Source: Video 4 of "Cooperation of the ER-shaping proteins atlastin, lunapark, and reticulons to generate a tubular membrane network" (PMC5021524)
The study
The authors use live human U2OS cells and Xenopus laevis egg extracts to ask how the membrane-fusing GTPase atlastin, the reticulons and lunapark act in forming and keeping the ER network.

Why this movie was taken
It looks at an early stage of ER network assembly outside cells. Light membranes from Xenopus eggs, already labelled with the lipophilic dye DiIC18, were mixed with buffer and an energy-regenerating system and imaged immediately. The caption lists no cytosol and no inhibitor. There are no intact cells; the single grey channel shows membrane (brighter means more dye signal), not a particular protein. One panel, spinning-disk confocal. The caption gives 0.5 s intervals for 39 s, shown at 10 frames per s, but the file holds 260 frames (about 251 distinct), more than the 78 or so expected, so the real time per frame is unsure. No clock is visible in the two frames supplied. Scale bar (yellow, top right) 2 µm.

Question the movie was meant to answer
What forms do the membranes take early in the assembly reaction, and how, if at all, do they change over time?

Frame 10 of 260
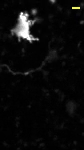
Egg ER membranes are here without a cell. Homogenising the egg breaks the ER into fragments and small vesicles, which carry their integral membrane proteins into the light-membrane fraction. From other work, atlastin molecules on apposing membranes pair and use GTP hydrolysis to fuse them, reticulons stabilise the high curvature of tubules, and lunapark concentrates at three-way junctions. The energy-regenerating system should sustain nucleotide supply; with no cytosol listed, the movie asks what forms the membranes take early on and whether they change.

At this point the membrane is unevenly distributed and has not formed a network. Much of it sits in a dense mass about 6 µm tall, whose short, knobbly projections suggest clustered vesicles or stubby tubules; the signal is too intense to resolve whether they have fused or merely stuck together. Nearby, one thin membrane strand runs for more than 10 µm and ends in a diffuse patch, perhaps a small sheet or a cluster out of focus. Its continuous, slender form fits an ER tubule, though it could be a string of tethered vesicles. Faint specks elsewhere are probably unincorporated vesicles and fragments. No polygons are visible, and one frame cannot tell whether the strand assembled here or survived preparation.

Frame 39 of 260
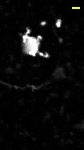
The membranes are mostly being carried along and flexing, with no clear network growth. The dense mass, the strand and the diffuse patch all shift about 4-5 µm in the same direction, so bulk flow or stage drift explains this better than active transport.

On top of that drift, the mass briefly shows an evenly lit, dimmer face a few micrometres wide beside a brighter ridge, then thickens again. A small membrane sheet tilting in the flow would look like this, so the mass is probably more than clustered vesicles. Its projections bend, curl and straighten while staying attached, the longest arm throughout. They are therefore flexible, anchored membrane processes, probably buffeted by thermal motion, although ongoing remodelling could look similar.

The strand undulates yet holds together, even where part of it fades, probably out of focus. This favours a tubule or firmly linked chain over loosely associated vesicles. A short spur at its brighter node may be a nascent branch, but no fusion is seen forming it. Two bright compact bodies and a faint thread now visible near them may simply have drifted into the field or focus. No polygons have formed.

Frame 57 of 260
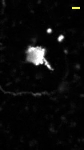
The egg membranes are still flexing and drifting rather than assembling a network. The mass moves about 3 µm, one compact body about 2.4 µm, and the other body and the diffuse patch about 3.5-4 µm, so the pieces are not rigidly linked. This relative motion fits flow through the chamber, not stage drift alone.

As the mass turns and folds, its smooth, dimmer face comes into fuller view, bordered by a bright, ragged rim, and at one moment a corner is drawn to a point. It may therefore include a flexible sheet with folded edges, not just clustered vesicles, though focus could mimic this. Its long arm hooks, forks at the tip and straightens without clear net growth, while the upper tuft fades, probably out of focus.

The strand's spur flattens back into a thickened spot, weakening my nascent-branch reading. A faint thread now links the diffuse patch to a small body, so the patch may be a junction or small sheet joining tubules. Focus probably revealed it; no fusion or polygon is visible.

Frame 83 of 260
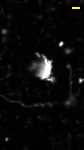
The egg membranes still drift and flex without assembling, but the connection between strand and patch is now clearer. As focus improves, the faint thread resolves into a slender process about 8 µm long that bows, kinks and straightens while keeping a small body at one end and the diffuse patch at the other. The strand can also be followed almost continuously into the patch. All three travel together, so they are probably physically linked, with the patch a small sheet or vesicle cluster between two tubules. That strengthens my junction reading, although luminal continuity cannot be judged.

The mass moves about 4 µm and turns. Its dim face persists beside a bright ridge, which fits a sheet or a surface sloping out of focus. Branched, hooked processes swing into view from its upper edge, while the long arm forks, straightens and folds without sustained growth.

The two compact bodies draw closer but do not merge, and one dims, so they probably lie at different depths. A third, dimmer and evenly lit round body drifts in on the far side of the mass, and a bright fragment appears beyond the slender process. No fusion or polygon is visible.

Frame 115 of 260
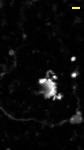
The egg membranes are still drifting and flexing, but sharper views now favour continuous sheets and tubules over loose vesicles. The patch tapers toward the slender process, then resolves into a body about 3 µm wide with brighter corners; the strand enters one and the process leaves another. This fits a small sheet with tubules drawn from its edges, although a compact cluster remains possible. Its sharpening is probably due to focus.

The mass keeps its dim face and ragged rim while its projections briefly form rings and loops, 1–2 µm across. The upper loop looks closed, then opens into a hook, so folded or overlapping tubules explain it better than a stable fused polygon, though brief contact followed by separation cannot be excluded.

The two compact bodies move apart, with no sign of tethering or fusion. A second long, beaded strand appears beyond the mass, probably drifting into focus, so extended membranes are not unique here. The pieces travel roughly 4–6 µm, consistent with uneven flow, and no network is spreading.

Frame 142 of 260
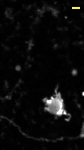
The mass is turning rather than growing, and the new view strengthens its sheet reading. It first narrows to a bright ridge about 5 µm long, then opens into a dimmer, evenly lit, rounded face about 3 µm across with a bright, knobbly rim. A flat sheet swinging from edge-on to nearly face-on would do this, because its membrane stacks up along the line of sight when seen on edge; a round vesicle would not narrow this way, though a flattened one could. The bright rim is then probably folds or crowded tubules at the sheet's edge. In other cells, reticulon 4 sits on tubules and sheet edges (PMC5081510); reticulons are not labelled here.

The upper loop straightens into a free-ended, beaded process, supporting a folded tubule rather than a fused polygon. This process then fades and reappears, and the lower arm coils, extends and hooks, with no steady growth.

The strand briefly kinks into a spurred V, then smooths without branching, as a flexible, continuous tubule would. Uneven flow carries the mass about 4.5 µm and separates the two bright compact bodies further as one reaches the edge of the field. The second strand breaks into blurred patches, probably losing focus. No network has formed.

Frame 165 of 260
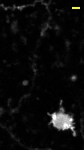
The egg membranes are still being carried and flexed, but more long, linked tubules are coming into view. A bright, beaded strand enters from beyond the mass and appears to meet a fainter thread at a bend or three-way junction. That thread can be traced, at moments almost without gaps, for over 20 µm through patches that were blurred earlier, so they are probably parts of one extended strand, joined visually by focus and drift rather than by new fusion. Whether the junction is fused or merely crossing is unclear. Meanwhile the first strand and its patch drift largely out of the field.

The mass narrows to an oval with a bright rim, then opens into a broader face, about 5 µm across including its rim. A tilting, flexible sheet fits this, although a flattened vesicle does too. Short processes radiate from the edge, while the lower arm extends, kinks, curls and shortens again, without net growth.

The mass and the dim, evenly lit round body near the long thread travel about 4 µm, but the remaining bright compact body only about 1 µm, again fitting uneven flow. No polygonal network is assembling.

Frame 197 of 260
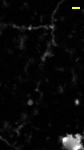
The egg membranes include what is probably a real three-way junction, carried along intact rather than assembled here. Three tubule-like arms keep meeting at one node while it drifts about 6 µm, and the third now extends several micrometres into view. With no fourth arm and no slippage, a chance crossing is unlikely. The arms swing from a Y towards a T, suggesting slack, flexible tubules rather than evenly tensioned ones. Atlastin-mediated fusion could have made such a junction, or it may have survived preparation; no fusion is seen. About 4 µm farther along, one arm bends where a side thread leaves it. Late in the interval this thread can be followed outward for more than 5 µm before it dims, so a second junction is likely.

The long thread breaks into patches, probably leaving focus. It passes close to the round, dim compact body without visibly capturing it.

The mass keeps its face and ragged rim as its upper process kinks, blurs, arches and gives way to stubs, then begins leaving the field. Most pieces travel 5-6 µm, so the flow is more uniform now. No polygons form.

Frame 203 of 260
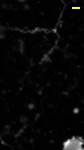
The three-way junction keeps holding as it drifts about 1 µm, and its surroundings now look more like a small piece of ER. The arm below the node kinks sharply, then straightens and can be followed into a roughly triangular patch, probably a small sheet with a tubule drawn from one corner. At that kink, the faint side thread is clearest midway through the interval and again just visible at the end. It stays with the bend as it moves, which strengthens the second-junction reading, although focus still limits it.

The beaded arm becomes wavy, and its bright bead spreads into an irregular stretch about 1 µm closer to the node. The bead may therefore have been a fold of slack tubule rather than an attached vesicle.

One compact body moves about 2 µm, twice as far as the other, and goes from oval to round as it dims, probably through rotation or focus. The mass slides further out of view. No fusion or polygon forms.

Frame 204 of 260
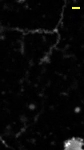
The junctions hold while slack tubules flex, with only about 0.3 µm of shared drift over this single frame. The side thread now visibly leaves the bend below the main node and continues outward for about a micrometre before fading. This again favours a second three-way junction, probably revealed by motion into focus rather than formed by fusion just now.

Farther along the beaded arm, a shallow wave sharpens into a small downward notch. Its tip lies almost directly above the short, blurred thread below, with a very faint signal bridging the gap. A side branch or tether tugging on the arm would produce such a notch, but thermal bending and chance alignment could too, so one frame does not establish a third junction. The bright stretch on this arm partly separates around a dim gap, consistent with a shifting fold in a slack tubule. No polygon has closed, and the compact bodies and mass are essentially unchanged.

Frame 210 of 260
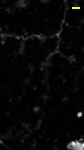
The tubules are showing more of an ER-like branched layout, with a second three-way junction now well supported. As the segment below the main node straightens, the faint side thread resolves into an arm that can be followed for at least 4 µm from the former bend. Its base stays put while both junctions drift about 1 µm, in step with the compact bodies. Arm and node were faintly present before, so focus and straightening probably revealed them, rather than new fusion. The arm first reaches farther out, then ends in a bright clump, through folding or tilting.

The triangular patch narrows into a bent process with a short crosspiece. A small sheet turning towards its edge would look like this, though a folded tubule fits as well. Aligned faint fragments below it hint at a continuation toward the lower thread, which kinks beside a compact body without lasting attachment.

The notch stays above the short thread and the gap narrows, but the thread barely shares the arm's drift, so a third junction remains unproven. No polygon has closed.

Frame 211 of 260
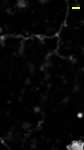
The junctions hold while the slack tubules between them change shape. Both three-way nodes stay about 4 µm apart and shift no more than roughly 0.3 µm, and the compact bodies barely move, so this is mainly local bending, probably thermal, rather than drift. The second node's side arm sags into a smooth curve but keeps its base.

Along the beaded arm, the short zigzags relax into longer waves. The notch rounds into a U, and its lowest point slides about 0.4 µm sideways while the thread below stays nearly still. A firm branch should have moved with it, so the third-junction idea weakens, although the thread's faint upper end still leans toward the arm.

The bright stretch opens into a tiny loop around a dim centre, fitting a refolding tubule better than a stable polygon. Above the main node, the upright arm now meets a small spot that lay beside it, perhaps a vesicle; contact or overlap is all one frame can show.

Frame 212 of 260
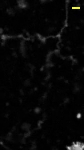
The second junction is pulled closer to the main one as the tubule between them slackens. That segment goes from gently curved to an S-shaped wiggle, and the nodes close from about 4.2 to 3.7 µm while keeping all their arms. The two nodes shift about half a micrometre or less, in different directions, so this is local flexing rather than shared drift. A fluid, untensioned tubule, probably driven by thermal motion, would do this without adding or losing membrane.

Along the beaded arm, the tiny loop closes up and the bright stretch becomes a steep fold, supporting a refolding tubule. Beside it a short section nearly disappears, probably tilting out of focus. The notch shifts sideways and a small ring appears next to it, perhaps where the arm overlaps a spot lying above; one frame cannot show fusion. The thread below follows only weakly, so a third junction stays unproven.

The upright arm now bends exactly at the small spot, favouring attachment over chance overlap. The brighter compact body turns oval again, probably by rotating.

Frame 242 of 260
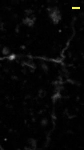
The branched membrane is carried along intact while the beaded arm loses its slack. The main junction keeps its arms as it drifts about 6.5 µm, against roughly 3.5 µm for the dim compact body, so uneven flow continues; the mass and the bright compact body leave the field. The arm's zigzags smooth into a nearly straight line, though the distance from node to bright bead shortens by about 1 µm. Fluid membrane may have slid into the bead or neighbouring tubules, but tilting could also shorten the visible arm.

The short thread below broadens into a diffuse patch about 3 µm across, thins to a rod and repeats this, as a small sheet turning between face and edge would. About two-thirds through, the arm dips to a sharp point meeting the rod's end, then straightens within two or three frames. Transient tethering or overlap fits this better than a stable third junction.

Below the main node, the aligned fragments become a nearly continuous strand reaching about 20 µm, supporting the suspected continuation. The second junction's side arm separates visually, then reappears, 4-5 µm long, joining the trunk about 5 µm below the main node. Trunk and side arm briefly outline a dim triangle about 2 µm across, probably by folding or overlap. No polygonal network forms.

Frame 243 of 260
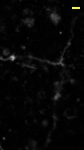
The junction holds while its tubules flex again, with no sign of fusion. The main node shifts about half a micrometre but the bead at the far end of the beaded arm moves only about 0.2 µm, so local bending adds to any shared drift. The upright arm's tight zigzag at its base opens into a smoother rise, while the beaded arm regains a few shallow waves. Slack thus remains in these tubules, making the earlier straightening look reversible rather than a lasting tension, as thermal bending would predict.

The short thread below swings to a shallower angle and stays apart from the arm, again arguing against a stable third junction. Below the main node, the side process shrinks to a spot with a faint link inward, probably by tilting out of focus. A hooked thread beside the lower strand now looks like an open ring nearly 3 µm across, perhaps a curled tubule or a vesicle's edge, but not a network polygon.

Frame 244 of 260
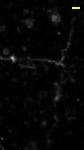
The branched membrane stays in place while its tubules bend between points that barely move, the signature of slack, fluid membrane. The main junction and the small spot on its upright arm each shift no more than about 0.2 µm, yet the smooth rise between them becomes a stepped kink roughly 3 µm from the node. The stretch beyond the spot stays fairly straight. Bending confined like this fits thermal motion better than flow, and it supports the spot being attached to the arm.

The beaded arm flattens near its bead and bows slightly near the node. The thread below turns almost parallel to it and remains separate; a very faint signal between them does not establish a junction.

The lower strand folds into a sharper elbow. Beside it, only a short rod and stub remain of the open ring, so a curled tubule moving through focus now seems likelier than a vesicle rim. No fusion or new polygon is visible.

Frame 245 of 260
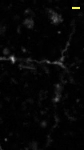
The branched membrane keeps its connections while slack moves around within its tubules. The main node and the bead at the far end of the beaded arm shift no more than about 0.3 µm. Between them, one stretch of the arm, nearly straight before, sags about 0.6 µm into a trough beside a low crest. On the upright arm, the stepped kink eases into a smoother curve while the attached spot hardly moves, and a gentle bend appears beyond the spot. Opposite changes in neighbouring tubules without net drift fit thermal bending better than flow, pulling or growth.

The short thread below barely changes angle as the arm sags and stays separate, so the two are probably not coupled.

Beside the lower strand, the rod and stub now join into a faint, open hook, supporting a curled tubule passing through focus. Faint signal again leads from below the main node toward the isolated side spot, consistent with a tilted process. No fusion or polygon is visible.

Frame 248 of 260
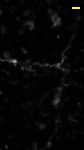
The branched membrane drifts again while its main junction holds and becomes clearer. Most pieces move about 0.5-1 µm the same way; one isolated speck travels nearly 2 µm, but such small free vesicles also hop irregularly by diffusion, so it says little about the flow. The thick bend at the junction resolves into a compact node with three distinct arms, which strengthens the fused-junction reading; the thickness was probably a tilted or folded tubule. A faint arm now leads from the node down to the blurred cluster, making continuity with the lower strand more plausible.

The spot on the upright arm merges into a plain bend, so my attached-vesicle reading now looks weaker than a transient fold in the tubule. A tiny spur appears near the arm's base, but a kink could produce it. The short thread moves with the beaded arm yet stays separate, as shared flow would predict.

Above, one body opens into a hook and another into a ragged rim around a dim centre. Curled sheets or tubules turning through focus fit this, though vesicles remain possible. No fusion or polygonal network is visible.

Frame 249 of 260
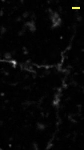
The branched membrane keeps its layout while bending locally, with no sign of new assembly. The main junction, the bright bead and most nearby fragments drift about 0.4-0.6 µm roughly together, so weak flow continues beneath the flexing. The bead, a compact spot with a separate dot below it last frame, now resolves into a continuous hook. It is therefore probably a sharp fold or short side process of the tubule rather than an attached vesicle.

The upright arm becomes more stepped as the tiny spur near its base disappears into the bend, which favours a passing kink over a nascent branch. The junction loses its compact form but keeps its arms, probably through tilt or focus. The short thread's end spot gives way to a faint upright process beside it, perhaps a curled end unfolding; no firm link to the beaded arm appears. Below the junction, the crosspiece shortens to a spot along the trail toward the lower strand, so continuity remains plausible. No fusion or polygon is visible.

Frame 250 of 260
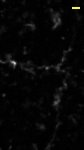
The branched membrane mostly bends in place. The main node shifts about 0.5 µm, while two free specks move about 0.4 µm in a different direction and the bright bead and lower cluster barely move. The node's displacement is therefore probably local thermal flexing of slack tubules, unlike the shared drift of the last interval.

The upright arm shows this best: its lower stretch leans over and its diagonal upper part folds into a short, flat step, with no break or new branch. The strand entering the bead goes from nearly straight to dipped, while the bead keeps its hook, supporting a fold or short side process.

The beaded arm's far end fades by about a micrometre, probably by tilting out of focus rather than retracting. Below the node, the crosspiece lengthens again and faint signal leads on toward the cluster, making continuity slightly more likely. Above, the blurred body sharpens into a curved rim, as a sheet edge or tubule turning through focus would. No fusion or polygon is visible.

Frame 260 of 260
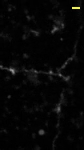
The branched membrane drifts once more and ends the movie with its main junction intact and its arms smoother. The node, the bright bead and the lower cluster all move about 1.5-2 µm the same way, while the small free specks wander in other directions, as diffusing vesicles would. The beaded arm's faded stretch returns as an almost continuous line to the bead, confirming that it had left focus rather than retracted, and its waves finally flatten. The upright arm straightens, steps and straightens again, as slack, thermally bent tubules would.

Midway, the third arm turns down and can be followed faintly into the cluster, the best evidence yet for continuity with the lower strand, though a gap reappears. The short thread opens into an even patch about 3 µm across, so it is probably a small sheet turning from edge to face; it overlaps or abuts the beaded arm without a clear join. The dim round body sharpens back into an even disc about 1.3 µm wide, the size it had before it left focus, perhaps a vesicle or lipid droplet.

Overall, these membranes include long tubules, small sheets and probable junctions, but no visible fusion or polygonal network. Active GTPase and fusion competence cannot be judged from that alone.

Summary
Egg ER fragments carry their shaping and fusion proteins with them. From other work, atlastin tethers and fuses membranes, reticulons maintain tubules, and lunapark appears to stabilise three-way junctions (PMC5021519). Times are frame numbers because the real interval is uncertain.

From frame 10, a dense membrane mass with short projections coexists with a thin strand more than 10 µm long. The mass shows a smooth face early on (14-20, 45-52), narrows to a bright ridge (121-131) and opens again with a ragged rim (135-197), so it is probably a tumbling sheet fringed by tubules. Its processes bend and curl without net growth. From frame 165, flow brings other long tubules into view, and by frame 197 a probable three-way junction is clear. A second, with its side arm visible at 184-192, is sharpest at 206-218; the side arm reappears at 236-242. The main junction lasts to frame 260 while its slack tubules kink and straighten. This change of scenery is mostly drift and focus, not a developmental sequence. I saw no clear fusion, sustained growth or lasting closed polygon; a faint triangle about 2 µm across (239-243) is probably folded or overlapping tubules.

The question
The movie answers this partly. Early membranes take several forms at once: compact round bodies and small fragments, small sheets (the tubule-fringed mass, and probably the rod-to-patch body at 216-260), long tubules without visible branches (10 and 142) and sparsely branched tubules (184-260). They are therefore more than loose vesicles, but not a polygonal network. Over time they drift, rotate and flex; connections persist, but the visible extent of branched membrane grows mainly because new pieces enter the field or focus. Whether the tubules and junctions formed just after mixing or survived preparation is unresolved, as is luminal continuity. Nor can the movie show whether atlastin was active.

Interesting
1. The main junction persists while its arms zigzag and straighten (197-260), so it does not seem to need taut arms over this short time. I am fairly confident of the persistence, less so of its cause. In other work, networks formed in vitro disassemble when GTPγS is added (PMC5587084), so continuing atlastin activity could still be needed. Lunapark labelling, and atlastin inhibition followed for longer, could test this.

2. Sheets and tubules seem to coexist before a network forms. The mass turns from bright edge to dim, even face, and a companion movie of the same reaction (Video 5) shows spiky bodies turning from even faces into thin bright rods, as flat sheets would. Confidence is fairly good for a flat shape, lower for a single sheet. Reticulon 4 sits at sheet edges in other cells (PMC5081510). Fast z-stacks, electron tomography and reticulon labelling would help.

3. The beaded arm dips to meet the short rod, then separates (231-232; apart by 234). As the rod is probably a small sheet seen on edge, this could be a tubule briefly tethered to a sheet without fusion, but overlap in depth is equally possible, so confidence is low. Two-colour membranes with lipid- and content-mixing assays, with and without GTP or dominant-negative atlastin, would separate contact, tethering and fusion.

